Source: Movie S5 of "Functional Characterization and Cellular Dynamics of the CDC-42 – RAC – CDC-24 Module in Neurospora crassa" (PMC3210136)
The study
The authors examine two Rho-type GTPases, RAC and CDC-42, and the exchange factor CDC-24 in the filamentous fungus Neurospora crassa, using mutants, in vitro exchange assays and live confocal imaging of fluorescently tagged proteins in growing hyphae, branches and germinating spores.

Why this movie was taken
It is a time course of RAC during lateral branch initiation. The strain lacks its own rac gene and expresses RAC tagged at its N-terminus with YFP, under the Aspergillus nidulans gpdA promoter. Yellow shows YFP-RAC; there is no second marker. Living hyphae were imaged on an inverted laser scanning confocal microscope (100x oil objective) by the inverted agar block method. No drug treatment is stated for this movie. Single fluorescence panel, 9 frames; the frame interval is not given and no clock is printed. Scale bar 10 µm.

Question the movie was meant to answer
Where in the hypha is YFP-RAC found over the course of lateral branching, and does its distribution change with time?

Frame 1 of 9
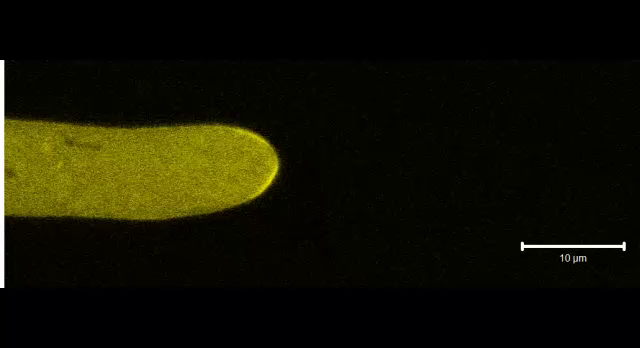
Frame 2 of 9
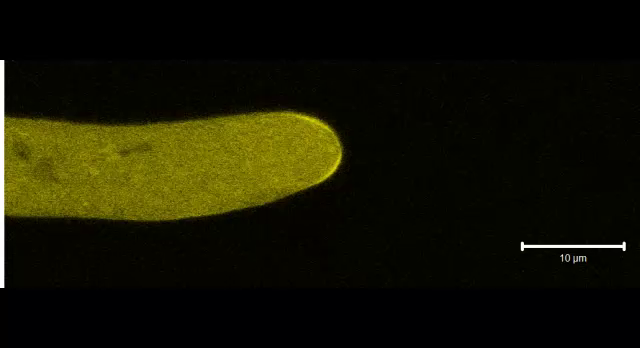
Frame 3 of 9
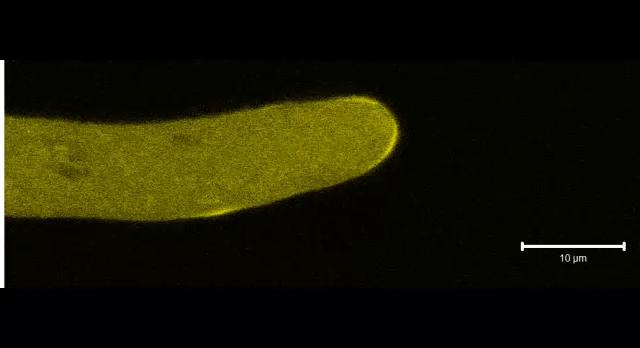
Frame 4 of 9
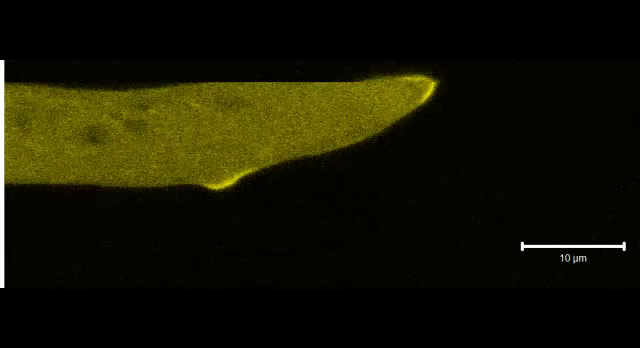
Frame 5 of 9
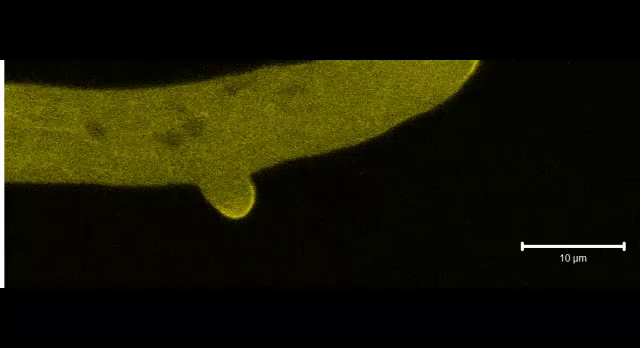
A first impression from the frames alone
A RAC-free pole at the parent apex, but an unbroken RAC cap at the new branch site. YFP-RAC lines two shoulders of the parent apex with a short gap at the growing front, and the gap moves forward with the tip. The flank patch is strongest in its middle, and the branch cap crosses the front as bulge and young dome. The same protein therefore has two membrane layouts in one cell at the same time. I infer that a new site starts as a RAC disc and becomes a ring once another polarity or secretory module occupies the pole. The branch reached roughly 11 um without a clear gap, so the switch would be late, or the fading of the cap hides it.

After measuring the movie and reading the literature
RAC: ring at old tip, cap on branch
In one filmed fungal cell, the growth-control protein RAC left a gap at the very tip of the main filament but showed no such deep gap on one newly forming side branch, as the source paper itself already reports.

Neurospora grows at hyphal tips and makes new tips by branching. The first reader saw that RAC, a Rho-type GTPase, leaves a gap at the parent apex but forms an unbroken cap at a new branch. This movie cannot test the proposed switch or its cause: it has one branch, one marker and single planes, and the branch leaves view before any ring appears.

The two layouts are there. I read membrane signal along the cell outline, relative to cytosol. In S5 frames 1-3 the parent apex has two shoulders and a gap that travels with the tip; the dips, 0.30-0.37, are about three times the limit for a noisy single cap. The other RAC hypha, S2, shows it in 8 of 8 frames, though in frames 5-7 the valley is shallower. So the gap is in 2 of 2 leading hyphae. The single branch shows no significant dip in 5 of 5 frames. Implanted gaps as deep as the parent's would have been found in 96-100% of trials. A gap half as deep would often be missed in frames 7-8, and caps in frames 6-7 are uneven, so early thinning at the pole is not excluded.

The method does not invent polar gaps. CDC-42 tips gave no significant dip in 21 of 25 frames; the other four had dips away from the pole, which shows the test is imperfect. Bleaching is 13%. A stage shift spoils the parent tip in frame 4.

The interpretation is partly supported. A crescent that becomes a ring is the authors' own conclusion, but it rests here on their text. The parent advanced about twice as far per frame as the branch, compatible with growth rate, but one pair of tips cannot separate rate from age or width. If the module said to occupy the pole is CDC-42, its arrival is not enough, because the paper puts CDC-42 at branch sites before RAC.

The source paper reports both layouts, contrasts them, cites this movie, and says RAC turns subapical at 20-30 um. Figures 7B and 10B show them and Figure 12 draws the ring; Figures 8 and 9 show drugs and septa. The nearest other paper, PMC12387980, finds a similar cap-to-collar change for endocytic patches as branches speed up. What is left here is measurement only. Two-colour z-stacks of single branches followed to 30 um would show when the pole clears.

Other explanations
1) Off-median plane creates or hides the gap. For: single planes; a grazing section of a small dome could fill a small gap; z-stack test cannot be run. Against: the gap holds in 11 of 11 frames in 2 hyphae. About 10% for the branch cap.
2) Shallow gap already opening in frames 6-8. For: uneven caps, relative dips 0.13 to 0.54, low power for a 40% gap in frames 7-8. Against: all dips within the null. About 15%.
3) Deep gap missed through noise. Against: 96-100% power in frames 4-8. Below 5%.
4) Bleaching or display scaling. Against: 13% cytosol loss and rim divided by cytosol. Below 3%.
5) Stage shift. It spoils the frame 4 parent apex and marks frame 8; frames 1-3 and 5-7 carry the result. Below 3%.
6) gpdA-driven expression alters the layout. Untested; it acts on both sites, so it does not by itself explain the difference.

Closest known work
PMC3210136 (source, opened): nearest. Same movie, same two layouts, same inferred switch, stated in text; it attributes the switch to growth rate. What is left: only the gap width, dip sizes and detection limits measured here.
PMC12387980 (opened, passages): in N. crassa branches (n = 17), germlings and regenerating hyphae, fimbrin-labelled endocytic patches form an apical cap that becomes a subapical collar as elongation rises (2.23 to 12.00 um/min in branches) and a Spitzenkorper appears; it proposes exocytosis displaces endocytosis, without claiming causality. Same cap-to-ring logic, different protein.
PMC5133687 (opened, passages; review): repeats the RAC germ-tube crescent and apical-dome localisation, citing the source.
PMC3265482 and PMC3653863 appeared in search only, not opened.

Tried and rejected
Fixed-depth rim average: failed, outline sits slightly off the membrane and the script stopped with an error; replaced by the best narrow depth band. 
Two-peak finder alone: suggested a gap deepening in frames 6-8, and called two peaks in 3 of 8 sampled CDC-42 frames; replaced by the single-cap null. 
First-draft statement that frame 8 had only borderline power for a deep gap: corrected by implanted gaps (96-98%). 
The null test is not perfectly specific: 4 of 25 CDC-42 frames pass p < 0.01, though off the pole; in S1 frame 25 the highest signal is at the end of the arc, with the tip at the field edge.
CDC-42 branch movie S4 viewed, not profiled. No z-stack, two-colour or longer-branch test can be run.

